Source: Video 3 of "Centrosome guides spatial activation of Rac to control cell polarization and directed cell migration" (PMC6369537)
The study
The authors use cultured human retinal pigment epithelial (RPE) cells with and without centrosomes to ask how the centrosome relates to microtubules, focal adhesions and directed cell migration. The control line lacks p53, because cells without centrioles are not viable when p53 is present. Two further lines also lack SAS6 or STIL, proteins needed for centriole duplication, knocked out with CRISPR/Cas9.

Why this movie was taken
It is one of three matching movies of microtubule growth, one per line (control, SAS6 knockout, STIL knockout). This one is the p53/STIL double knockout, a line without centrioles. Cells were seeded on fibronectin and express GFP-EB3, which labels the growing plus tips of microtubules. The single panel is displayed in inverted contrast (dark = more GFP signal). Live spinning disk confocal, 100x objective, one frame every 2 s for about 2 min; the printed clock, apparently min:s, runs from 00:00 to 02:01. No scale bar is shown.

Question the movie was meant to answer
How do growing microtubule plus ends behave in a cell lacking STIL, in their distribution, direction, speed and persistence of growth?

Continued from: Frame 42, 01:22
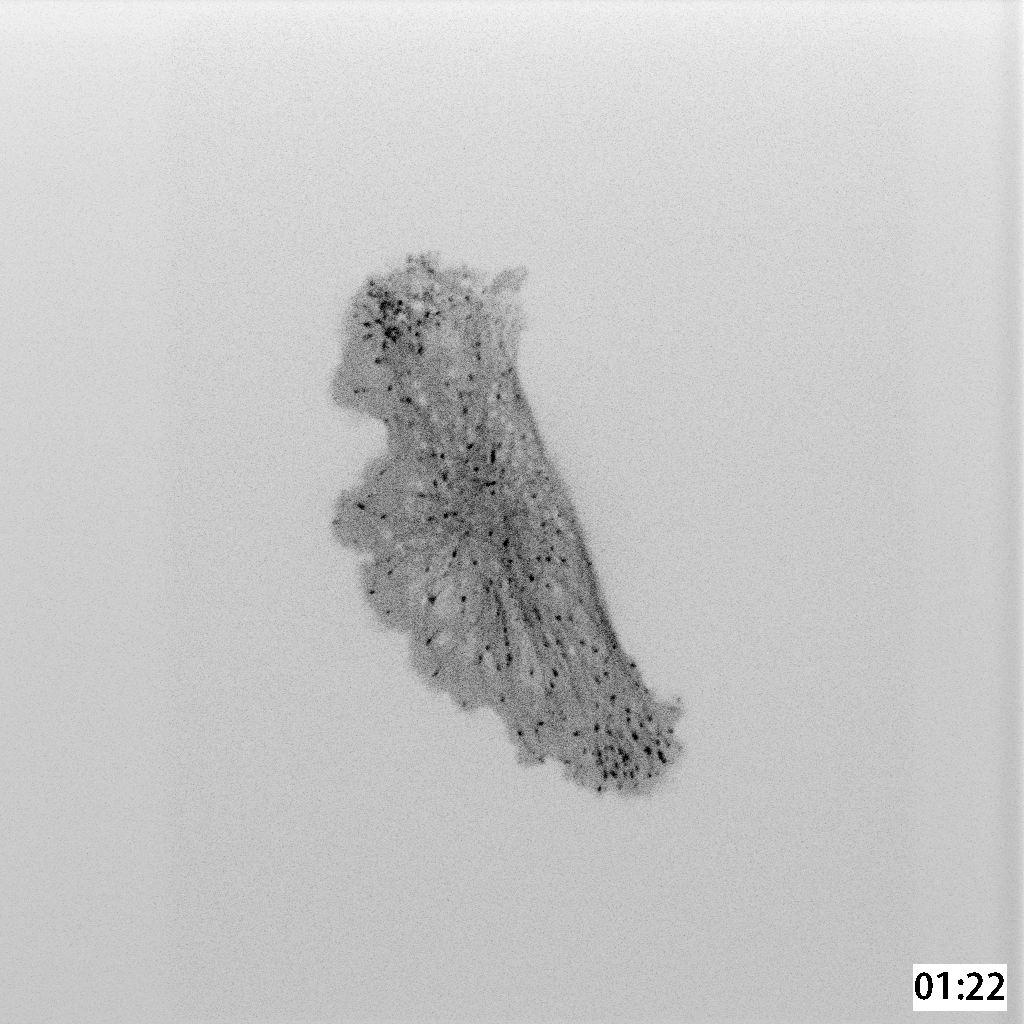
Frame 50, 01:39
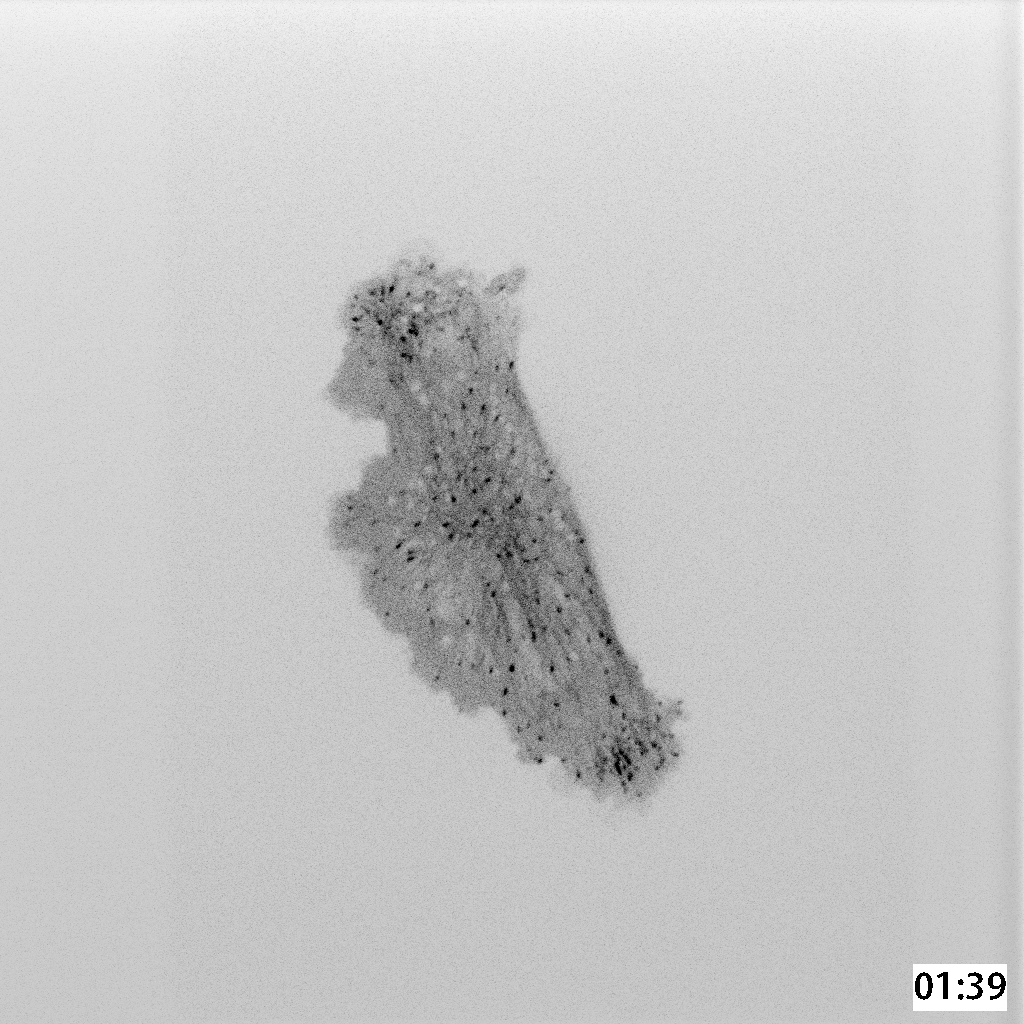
The acentriolar focus keeps supplying plus ends, but with a brief lull. After the burst at 01:22, its comets move outward toward the neck and into the broad lamella, and the number at the centre drops to about four by 01:29–01:33. About a dozen lie there by 01:37–01:39. This could be a real fluctuation in nucleation or regrowth, but new comets start at the focus at irregular times, and a gap of this size can arise by chance from a steady site.

The earlier neck comets advance toward the upper lobe, whose compact crowd becomes more scattered. Growing ends again line the taut side by 01:39, so the scarcity there at 01:22 was temporary. In the side lobe, two comets persist near the edge until about 01:33, then only one remains distinct, consistent with another local pause or catastrophe.

At the lower tip, comets pack into a tight group set back from a faint, slightly extended fringe. That fringe is probably actin-driven protrusion that microtubules have not yet entered; actin is unlabelled. Growth is about two-fifths slower than at the start of the movie, so plus ends probably need longer to follow such an advance.

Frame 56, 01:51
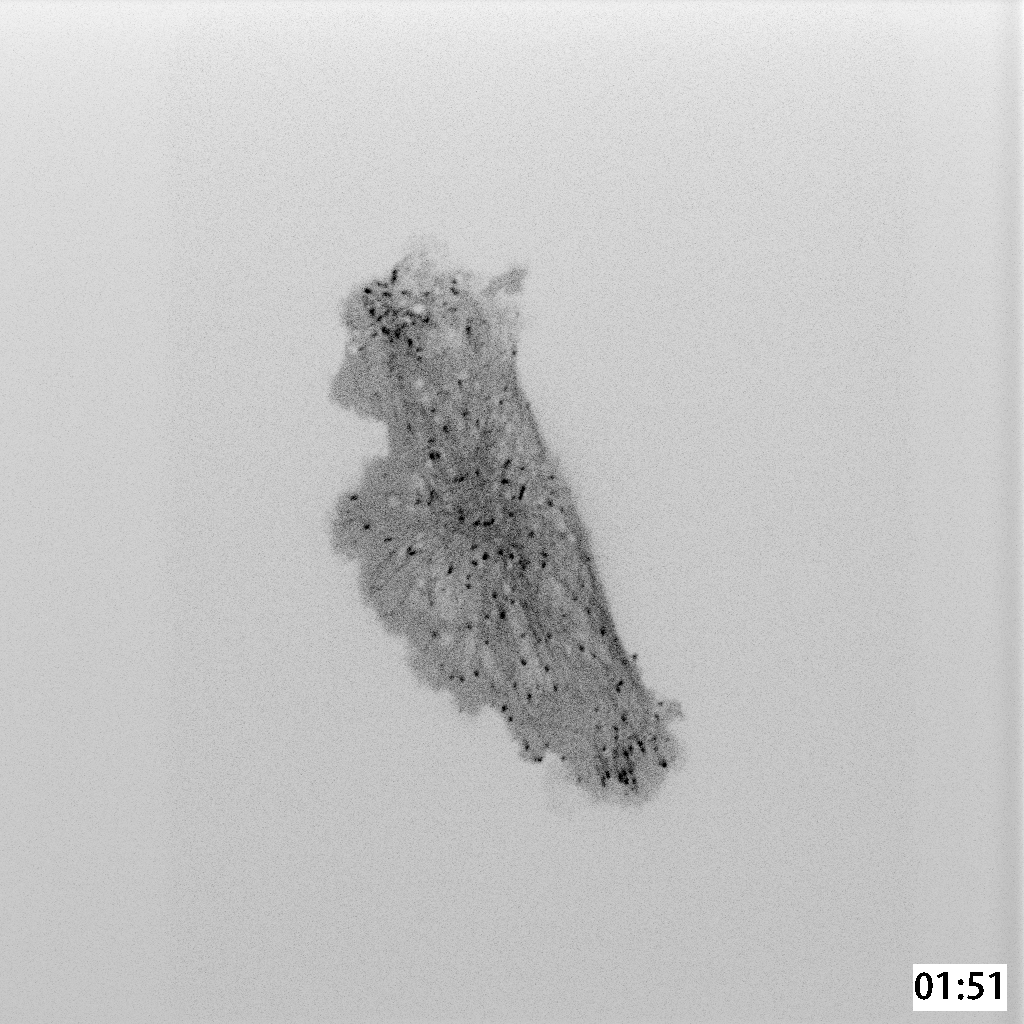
The acentriolar focus keeps supplying growing ends without a clear break between one release and the next. The dense group seen at 01:39 spreads outward by about 01:45, strong comets are close to the centre at 01:47, and by 01:51 comets lie on several sides of it. The number near the centre stays roughly steady throughout, which fits ongoing nucleation or regrowth from one site better than a regular cycle.

The neck thins as its comets move on or stop growing, while growing ends again pack into the upper lobe. Several comets enter the broad lamella up to 01:49, but few remain near its left margin at 01:51, as expected if growth pauses or ends there, and growth is now little more than half as fast as at the start.

Where the taut edge meets the lower tip, one plus end keeps EB3 while barely moving from about 01:45, probably slowed against the boundary. The tip's comet group now lies closer to the outer edge in parallel streaks, so microtubules seem to be approaching the earlier fringe. The cell body stays in place.

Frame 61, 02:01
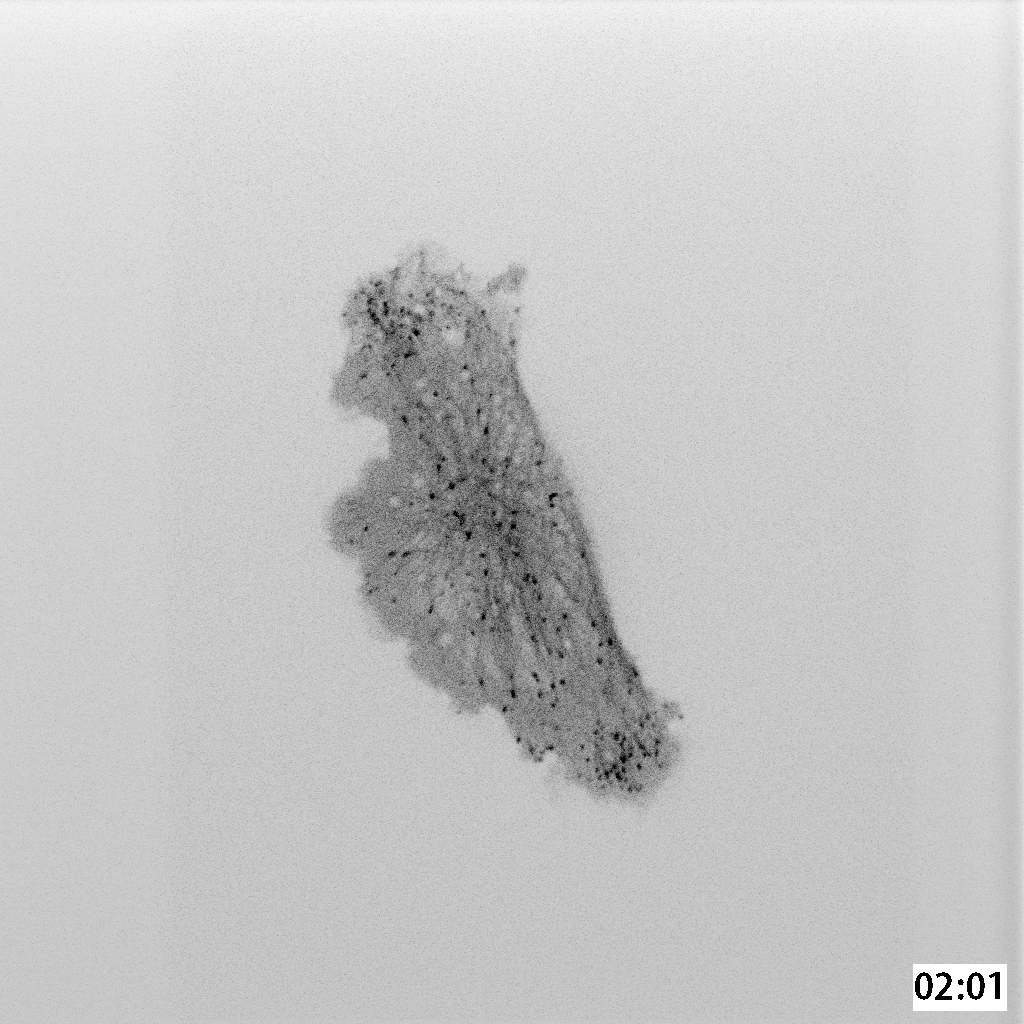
The acentriolar focus keeps sending out plus ends to the end of the movie, but they now grow at about half their starting speed. The comets below it at 01:51 advance along several lanes into the lower lamella by 02:01, while others line up through the neck toward the upper lobe around 01:57–01:59. Fresh comets then lie close to the focus again, whether from nucleation or regrowth.

Growth stays guided and locally limited. Comets still follow the taut edge into the lower tip, whereas one at the base of the side lobe keeps EB3 almost in place over the last 8 s. It lies several comet lengths short of the margin, so an internal obstacle or very slow growth holds it rather than the edge. The tip's parallel streaks become a more mixed crowd, as expected if ends arrive, deflect and turn over there.

Over two minutes, this STIL-deficient cell keeps a focused, mostly outward-growing array despite lacking centrioles. Growing ends near the focus are as numerous as at the start, while those in the upper lobe, lower tip and broad lamella's margin have thinned. Supply has therefore held up while the slower ends reach less of the periphery. The focus remains unidentified, and speed in micrometres needs a scale.

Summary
This RPE cell builds a focused microtubule array without centrioles, and its microtubules then grow more and more slowly. GFP-EB3 marks only growing plus ends. Of those followed along fairly straight paths, about 86% move away from one region near the cell middle and 7% toward it, so minus ends probably lie centrally. From 00:00 to 02:01 this focus shows no clear movement while comets turn over within about 10 s. It supplies the upper lobe (00:28–00:38), the broad lamella and lower lanes (00:52–01:06), then nearly all sides (01:22). Its output dips briefly at 01:29–01:33, but new comets start there at times no more clustered than chance. EB3 cannot tell nucleation from regrowth. Microtubules probably grow along older ones below the focus, and they follow the taut edge. At the lobed margin, comets slow or fade, as expected for pausing or catastrophe. Growth speed falls by about half everywhere except perhaps the neck, where few ends can be followed. The focus keeps its number of growing ends while the upper lobe, lower tip and lamella margin lose some. The outline changes little.

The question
Largely, for this one cell. Distribution: plus ends radiate from a central focus and crowd both ends of the cell. Direction: mostly outward, including in the lower tip and, less uniformly, in the upper lobe. Speed: micrometres cannot be given without a scale, but if the three movies share one, this cell starts close to the control (5.0 versus 5.1 pixels per 2 s) and ends at under half the control's rate (2.2 versus 5.0). Persistence: a followed comet keeps EB3 for about 10–12 s early and late, similar to the control, so the distance grown per comet shrinks by about 40%. These lifetimes are minimum values, because crowding breaks paths. The control's array is similarly outward (90%), but its microtubules meet at a compact EB3-rich body that this cell lacks. One cell per line cannot show what losing STIL causes.

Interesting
1. Growth slows by about half in two minutes, and comets shorten with it. I am confident of the slowing: comet width does not change and brightness drops only slightly, so defocus and bleaching do not explain it. The control slows by only about a tenth and the SAS6 knockout by about a fifth. Light damage is a candidate, since illumination slowed EB1 comets in HeLa cells by 11% at a weak 488 nm dose and by 40–50% under stronger red light (PMC4611486). A drop in temperature, this cell's health or a real sensitivity of acentriolar cells could also explain it. Vary the light dose and frame interval in many cells of all three lines.

2. The focus is diffuse. Averaged over the movie, its brightest point is about 1.7 times the typical cell signal, against 4.3 in the control and 4.5 in the SAS6 knockout. In RPE1 cells that lost centrioles to a PLK4 inhibitor, pericentriolar material moved to the Golgi and microtubules reorganised around it (PMC9307276), so a Golgi-based site would fit here. Moderate confidence for one cell. Stain both knockouts for centrin, pericentrin, γ-tubulin and GM130, and disperse the Golgi during imaging.

3. Plus ends stay about three times denser in the lower tip than at the broad lamella's margin (00:38, 01:06, 02:01). Adhesions or local stabilisers might retain growing ends in the tip, or tracks may simply converge there. I am confident of the contrast, not its cause. Image EB3 with paxillin and CLASP, then perturb CLASP or adhesions.

